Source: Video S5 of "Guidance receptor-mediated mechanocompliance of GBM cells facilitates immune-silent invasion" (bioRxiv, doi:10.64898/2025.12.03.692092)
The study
The authors use CRISPR/Cas9 to delete the guidance receptors Plexin-D1 and Plexin-B2, singly or together, in patient-derived human glioblastoma stem cell (GSC) lines, and test what the receptors do in cell shape, membrane behaviour, migration through narrow spaces and interaction with immune cells.

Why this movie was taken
It is one of three similar movies (S3 to S5) comparing living SD2 GSCs on laminin-coated dishes. Left panel: control cells (Ctrl). Right panel: cells lacking both receptors (PB2-PD1 DKO). Live dyes: NR12A (red) labels cell membrane, SPY-Tubulin (green) labels tubulin, and MitoTracker (blue) labels mitochondria. Confocal imaging; no microchannels and no microglia are mentioned for this movie. The printed clock runs from 00h00 to 05h01; the frame interval for this movie is not clearly stated. Scale bar 20 µm.

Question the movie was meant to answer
How do cell shape and cell extensions behave over time in control and double-knockout cells, and where are tubulin and mitochondria located meanwhile?

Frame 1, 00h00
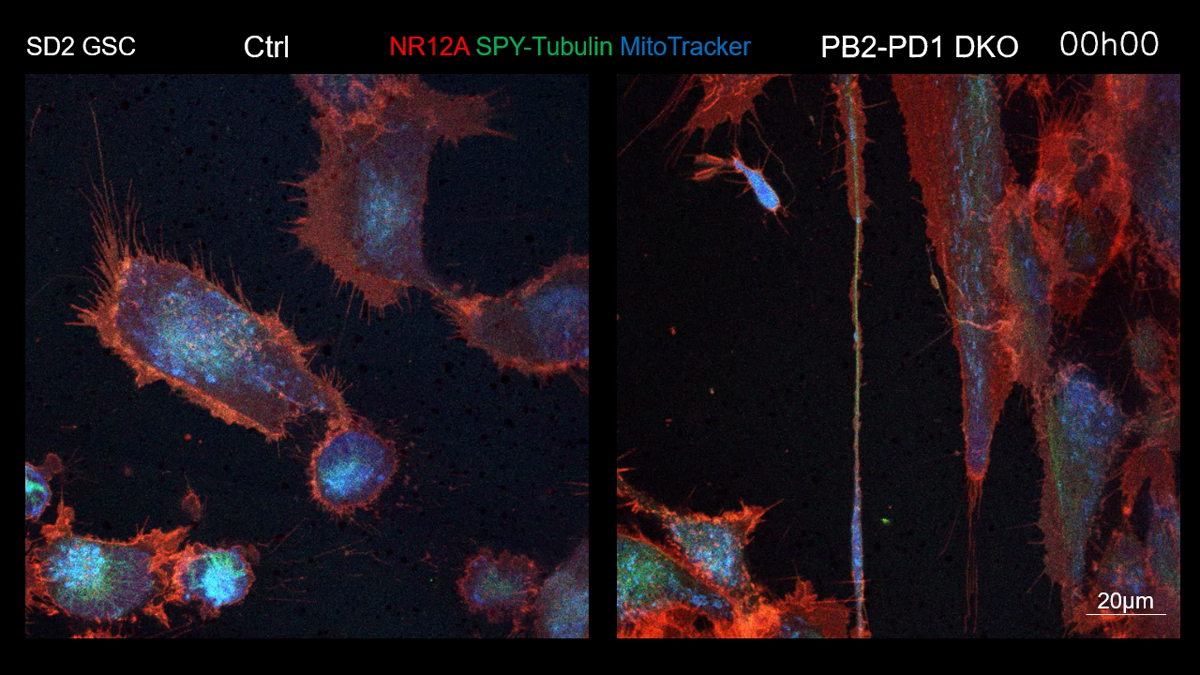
Glioblastoma stem cells migrate by gripping laminin through integrins, pushing out actin-driven membrane at the edge and pulling in the rear with actomyosin. Microtubules stiffen the longer extensions and serve as tracks for mitochondria. In other cells, plexins bind semaphorins and act through a GAP domain on Rap GTPases, which tunes adhesion and the cytoskeleton. The experiment asks what happens to shape and extensions when Plexin-B2 and Plexin-D1 are both missing.

At the start, control cells are mostly compact, either broad and spread or small and round. NR12A outlines thin ruffled margins bristling with fine filopodia-like or retraction fibres, while tubulin and MitoTracker signal concentrate in the cell body, leaving the outermost rim nearly free of mitochondria.

Several double-knockout cells are far more drawn out. One extension runs the full height of the field, over 100 µm, with tubulin along its length and mitochondria in stretches of it, so it is a microtubule-supported process rather than a filopodium. A neighbouring cell tapers to a point trailing thin membrane fibres, its mitochondria aligned along its axis. Other knockout cells are broad or compact, so the phenotype is mixed. The long process could be growing, or could be a tail that failed to retract; one frame cannot tell.

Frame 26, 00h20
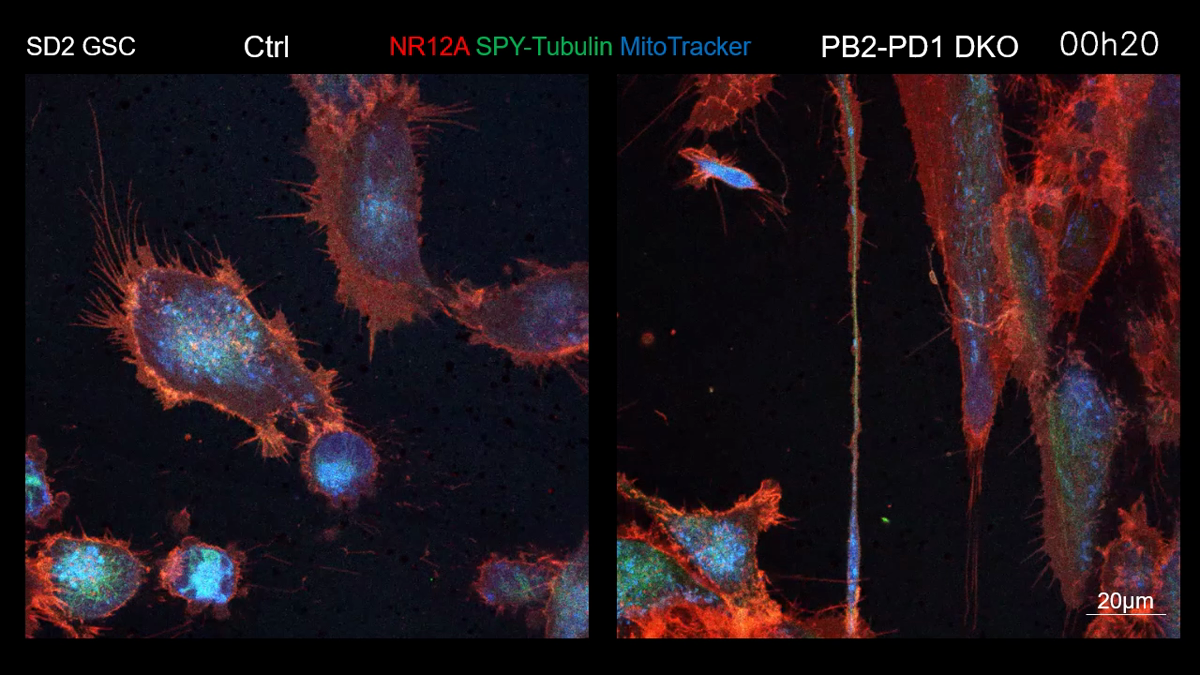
Cells in both genotypes are remodelling, mostly by withdrawing one edge while another stays active. The large control cell pulls in its upper end by about 5 µm, leaving fibres anchored in the gap, so these are probably retraction fibres still held by adhesions. Meanwhile small ruffles form along its flanks, and a fan of membrane appears near its narrow end. Two lower control cells lose the membrane linking them, and one becomes more compact. Tubulin and mitochondria stay central.

Among the knockouts, the tapered cell's tip withdraws roughly 7 µm toward its body, lengthening the fibres behind it, which identifies this end as a retracting tail. The small mitochondria-rich cell (or possibly a cell fragment) moves its contents through a narrow neck into its front protrusion, then shortens, probably through actomyosin contraction of the rear. Loss of both plexins therefore does not abolish retraction. The long process neither grows nor retracts visibly, consistent with stable microtubule support and anchorage, though its ends lie out of view.

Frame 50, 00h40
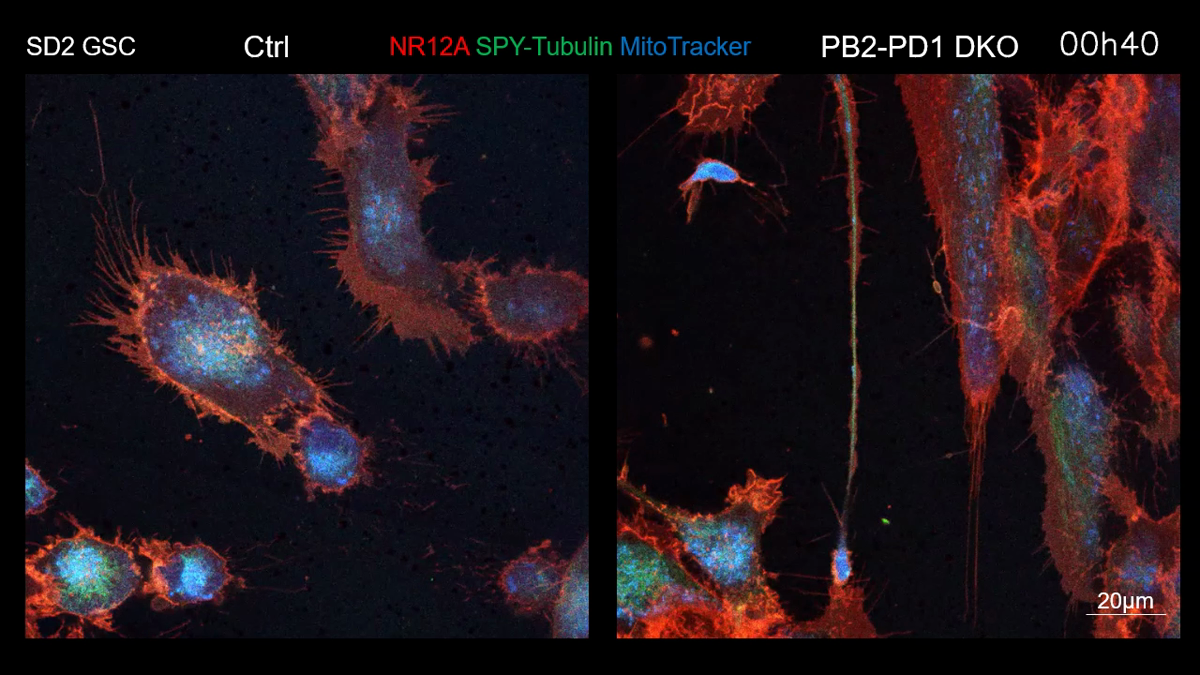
The double-knockout process that looked static is now being remodelled at its lower end. Its mitochondria, spread over about 25 µm, gather into a bulb about 10 µm long, while the shaft above thins to a membrane thread with little tubulin and short side fibres. The contents probably drain out of this stretch under cortical tension, or by microtubule loss or transport. The bulb sits at the edge of a spreading membrane fan. This fan joins the lower cluster and was already present beside the process at the start, so it is probably a neighbour's lamella rather than the process's own growth-cone-like front. This corrects my view of the process as uniformly stable: only the upper shaft keeps its tubulin and length. The tapered cell's tail withdraws a further 11 µm or so, stretching its fibres, so rear retraction continues without either plexin.

Control cells exchange fronts and contacts over shorter distances. The upper cell drops its lower spike and spreads a broad lamella toward its right-hand neighbour, which pulls back its tapered end. The two lower cells touch again through ruffles, with mitochondria still central.

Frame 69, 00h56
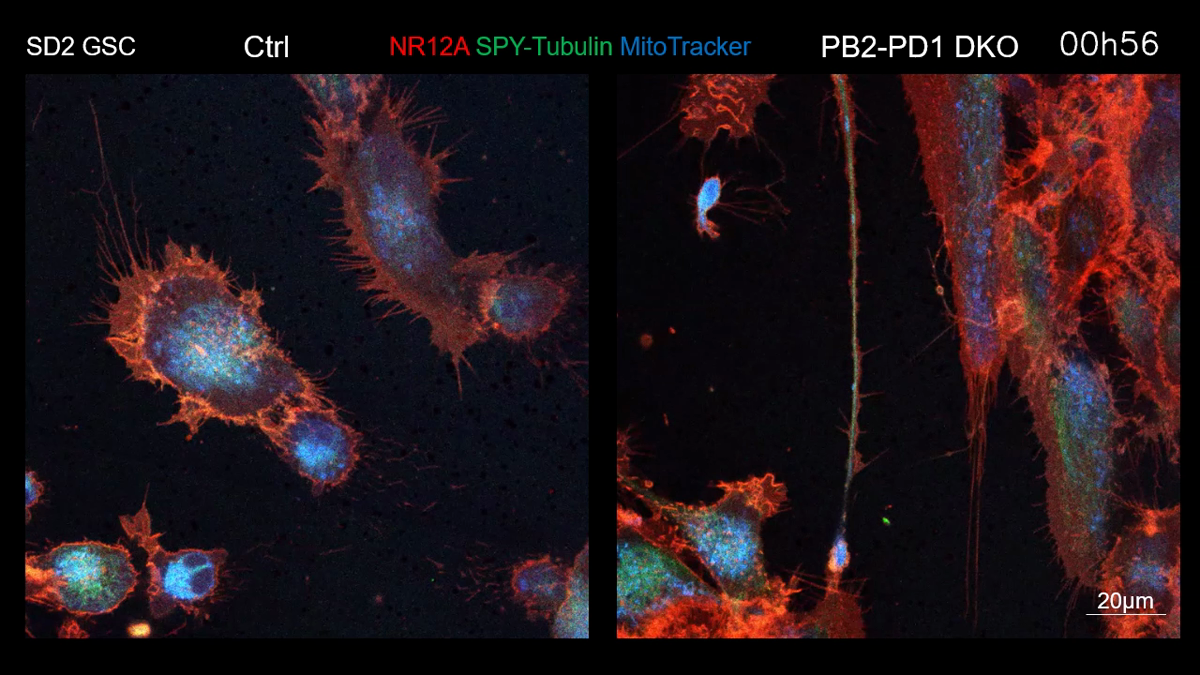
Control cells are reusing ground they had withdrawn from. The large cell's upper end stops retreating and, late in the interval, pushes out broad membrane flaps between its anchored fibres. The fibre adhesions probably give new actin-driven protrusion a ready foothold. The small cell at its other end is drawn about 3 µm closer. Below, the smaller cell loses its renewed contact with its neighbour and sends a stalked membrane fan about 15 µm outward. MitoTracker stays out of this fan and surrounds rounded dark areas in the body, perhaps nucleus or vacuoles. The upper cell's lamella narrows to a spike as its right-hand neighbour rounds up.

Among the double-knockout cells, the mitochondria-rich cell or fragment swings its rear in behind its front, leaving fibres behind. The tapered tail withdraws roughly another 7 µm. The long process keeps its tubulin-containing shaft, but its bulb shifts about 3 µm back up toward it, so one-way drainage away from the shaft now looks too simple.

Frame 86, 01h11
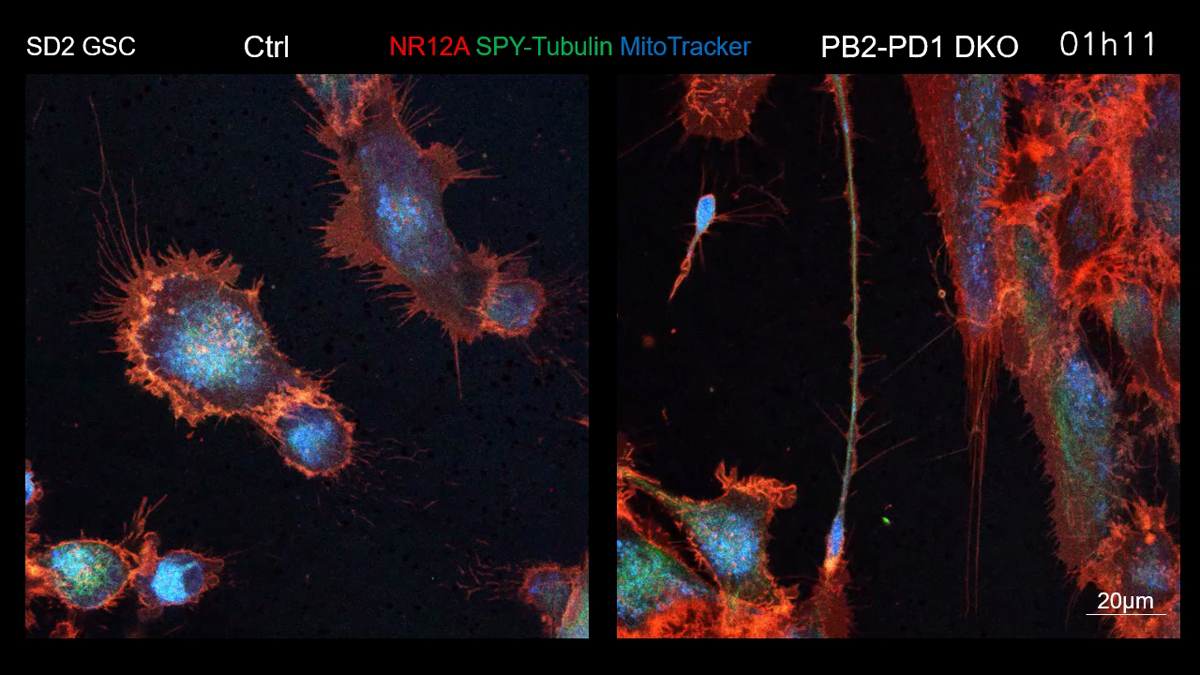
The small mitochondria-rich double-knockout cell (or fragment) changes from hauling in its rear to sending out a process. A flat membrane tongue appears by 01h01, then narrows into a tapering extension reaching roughly 15–20 µm from the body. Its mitochondria stay behind and little tubulin shows in it, so actin probably drives the outgrowth, with contraction thinning it afterwards.

The long process's bulb moves another 4 µm or so up toward the shaft and stretches. Over the same interval one mitochondrial cluster inside the shaft creeps about 6 µm the other way, toward the bulb, while a second higher up barely moves. The contents therefore shift in both directions at once. This creep, about 0.4 µm per minute, is far slower than a motor running steadily on a microtubule, so it could be halting transport or slow flow of the shaft's interior. Fine lateral fibres become longer or more obvious along the shaft. One crosses the gap toward the tapered cell; which cell made it is unclear. That cell's tail withdraws about 8 µm more.

In control cells, protrusions are shorter-lived. The stalked fan narrows, then collapses to a few fibres as its base re-establishes contact between the two lower cells. The large cell keeps broad flaps between its anchored fibres, while the upper cell widens a side lamella and its right-hand neighbour shrinks back further.

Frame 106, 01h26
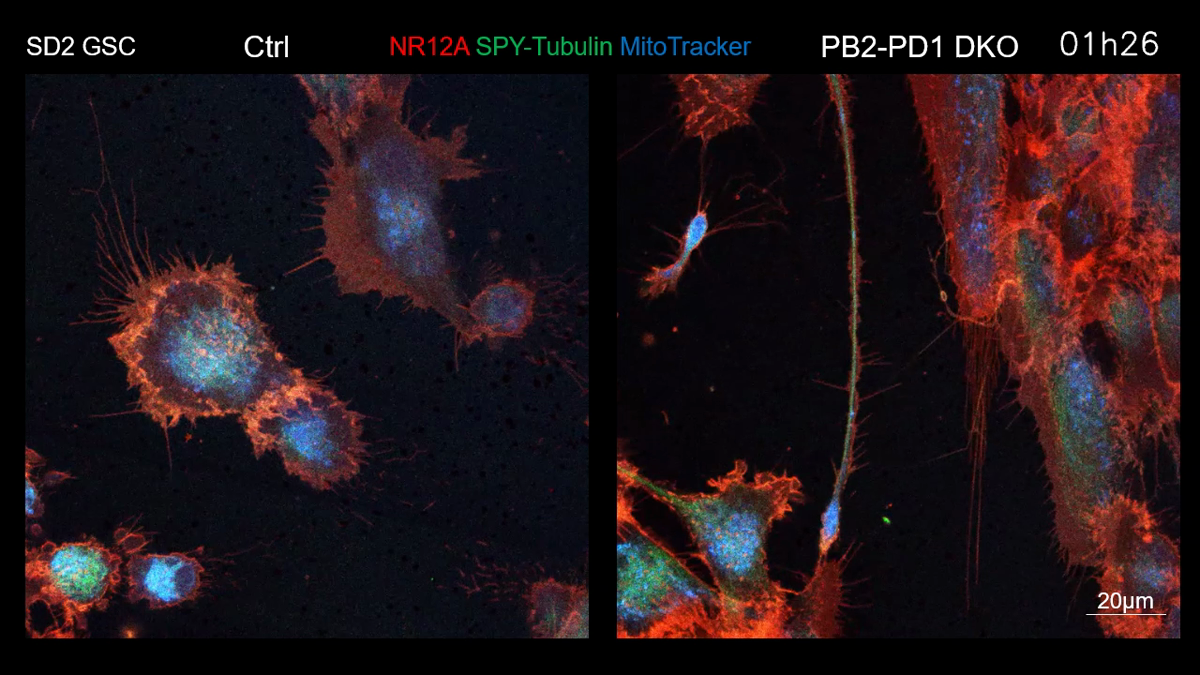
The small mitochondria-rich double-knockout cell (or fragment) turns its new process into movement. The process tip splays into small branches by 01h16 while the body elongates and follows by about 7 µm, with mitochondria entering the base of the process and a thin fibre stretching behind. The branched tip has probably gripped laminin, so traction and rear contraction can bring the body forward.

The long process keeps its tubulin-containing shaft, while its bulb rises another 4 µm or so and the membrane below narrows to a point, suggesting sustained pull toward the shaft. The tapered cell's tail withdraws only about 5 µm, slower than before.

Control cells keep switching between spreading and withdrawal. The small cell attached to the large one flattens and extends a lamella over its old fibres, again reusing ground. The large cell grows a filopodium roughly 10 µm long without visible tubulin, so probably actin-based. The upper cell broadens its side lamella as its lower end thins to a tail, uncovering its rounded right-hand neighbour. The lower pair separates again, and the larger of the two rounds up, its body narrowing from about 19 to 16 µm.

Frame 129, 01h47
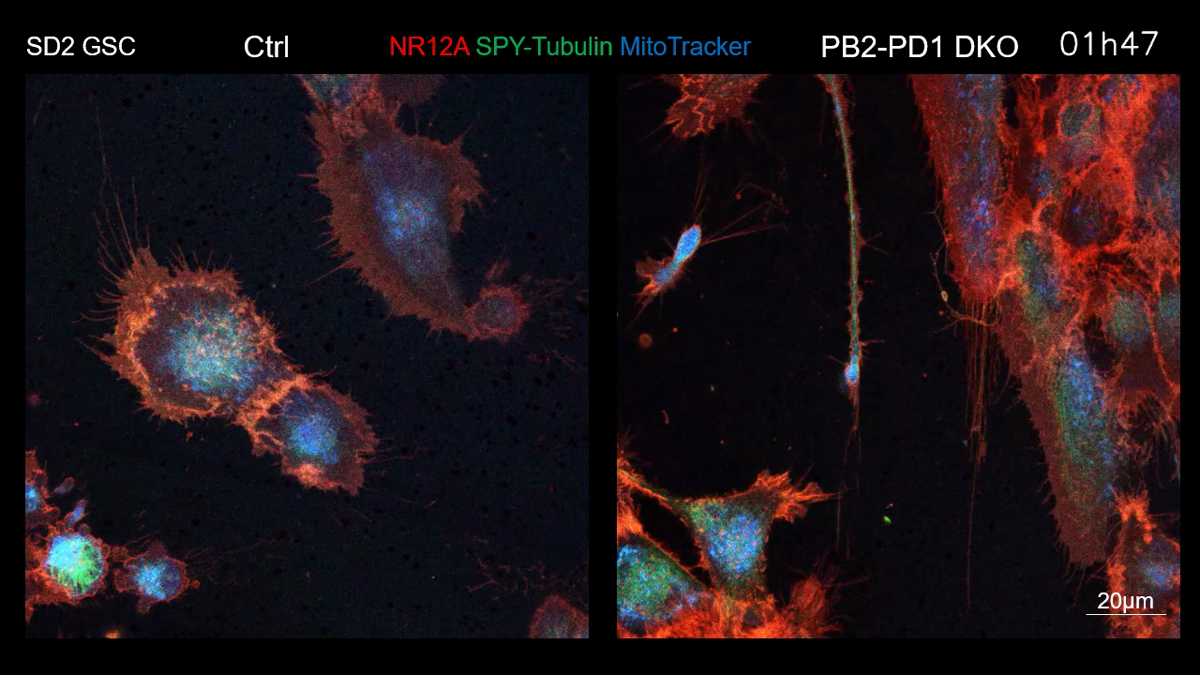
The long double-knockout process now retracts decisively. Its mitochondria-filled bulb leaves the membrane fan below and travels roughly 40 µm up toward the shaft, nearly all of it by 01h42. It averages about 2.4 µm per minute over that stretch, then slows to about 0.6. Only fine membrane fibres remain along its former path. Probably its distal adhesions gave way and stored tension or actomyosin contraction pulled the end in. Tubulin remains in the shortened shaft, so my earlier idea that microtubules and anchorage kept the process stable holds only while its end is attached. The fan does not follow the bulb: it stays joined to the lower cluster and draws back toward it, leaving its own fibres. It is therefore most likely a neighbour's lamella, which suggests that the process had been held at a contact with another cell.

The tapered knockout tail withdraws another 7 µm or so, while its lower neighbour spreads its flank over the fibre-covered ground. The small mitochondria-rich cell or fragment hauls its rear toward its branched front, which mitochondria now fill.

Control cells remodel more locally: the large cell loses its long filopodium and spreads membrane between its anchored fibres, and its attached neighbour broadens outward, mitochondria still central. The rounded lower cell becomes spherical with membrane blebs, and its tubulin and MitoTracker signals brighten, probably because its contents pack into a smaller, thicker body.

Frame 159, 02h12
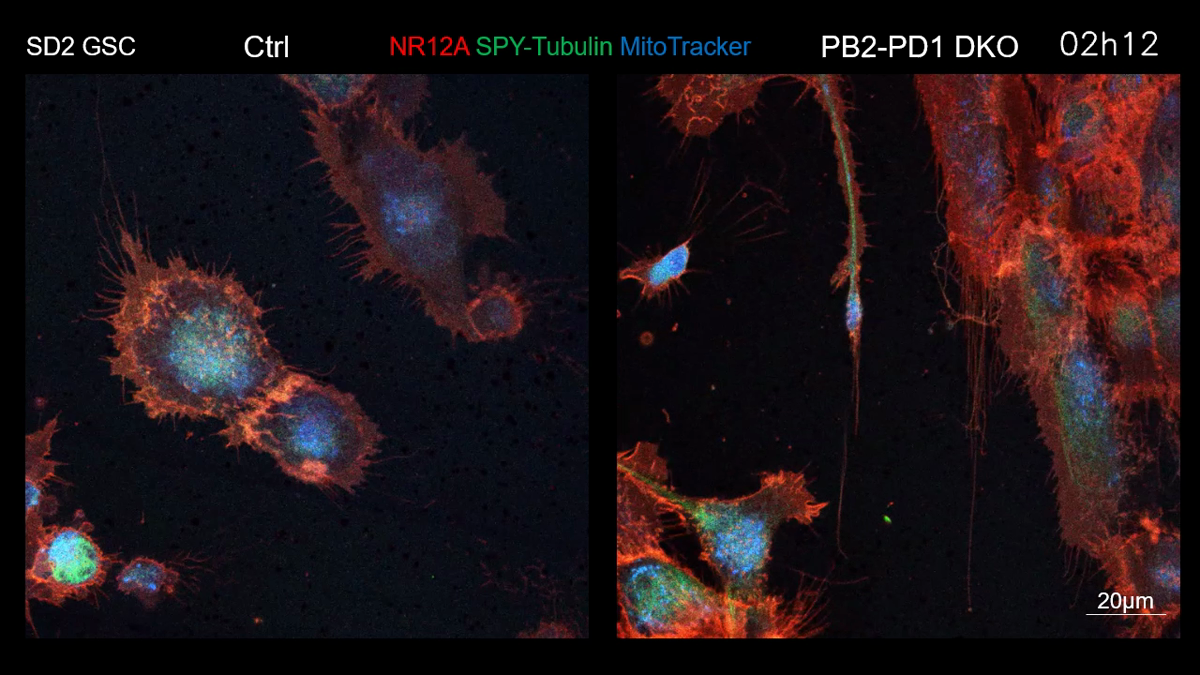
The long double-knockout process keeps retracting, now slowly and steadily. Its mitochondria-filled bulb climbs another 12 µm or so at about 0.5 µm per minute, stretching thin fibres behind it. The fast phase probably released stored tension; the slower one may reflect continued contraction against remaining adhesions. The process is not simply passive: by 01h57 a flat membrane flap without visible tubulin or mitochondria spreads from one side just above the bulb, then shrinks to a ruffle by 02h12. This is probably actin-driven protrusion, fed perhaps by membrane gathered during shortening. Tubulin still fills the shaft's core.

The small mitochondria-rich knockout cell (or fragment) pulls its body into an oval behind a spiky front, moving about 3 µm and leaving its trailing fibres on the laminin.

In control cells, the upper cell pushes its side lamella several micrometres outward, while the large cell's upper edge narrows to a spike. The small round cell below, ringed by blebs, shrinks from about 12 to 8–9 µm across and drifts toward its rounded neighbour, leaving branched fibres behind. It may be dying, detaching or lifting out of the focal plane; the membrane, tubulin and mitochondrial dyes do not tell these apart.

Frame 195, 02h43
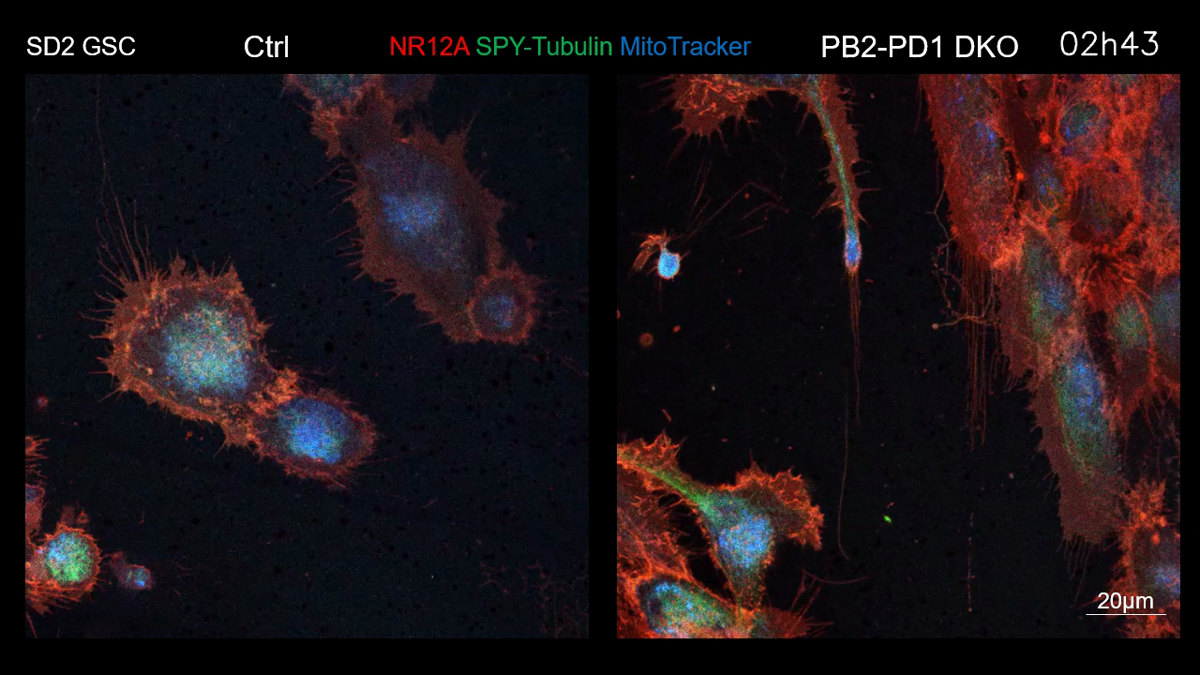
The long double-knockout process keeps hauling itself in at a nearly steady pace: its mitochondria-filled bulb climbs about 16 µm, or 0.5 µm per minute, while its trailing fibres lengthen. The matching rate supports sustained contraction against adhesions rather than recoil. Its tubulin core persists as spiky membrane widens along the upper shaft, perhaps using membrane freed by shortening. The upper end of the shaft now visibly joins a cell body that carries a ruffled lamella on the far side, so the process is that cell's own long extension.

The tapered cell's tail barely moves, but its longest fibre snaps by about 02h33. The stretch still joined to the cell pulls back, while the far stretch stays on the laminin and breaks into a row of dots, so the fibre fails along its length before all its adhesions let go.

The small mitochondria-rich knockout cell (or fragment) stops advancing. It withdraws its spiky front, rounds into a ball and raises a membrane tuft on another side, so its polarity was not stable. The lower knockout cell instead widens its lamella along its flank, with a ruffling, fluctuating edge. Mitochondria stay in the body and tubulin is strongest in the opposite process, suggesting an actin-driven lamella.

Among controls, the large cell pulls its upper spike in by about 7 µm, baring anchored fibres, while its attached neighbour compacts. The upper cell's lower end broadens again beside its re-spreading round neighbour. The small cell below shrinks further, which makes injury more plausible but does not prove it.

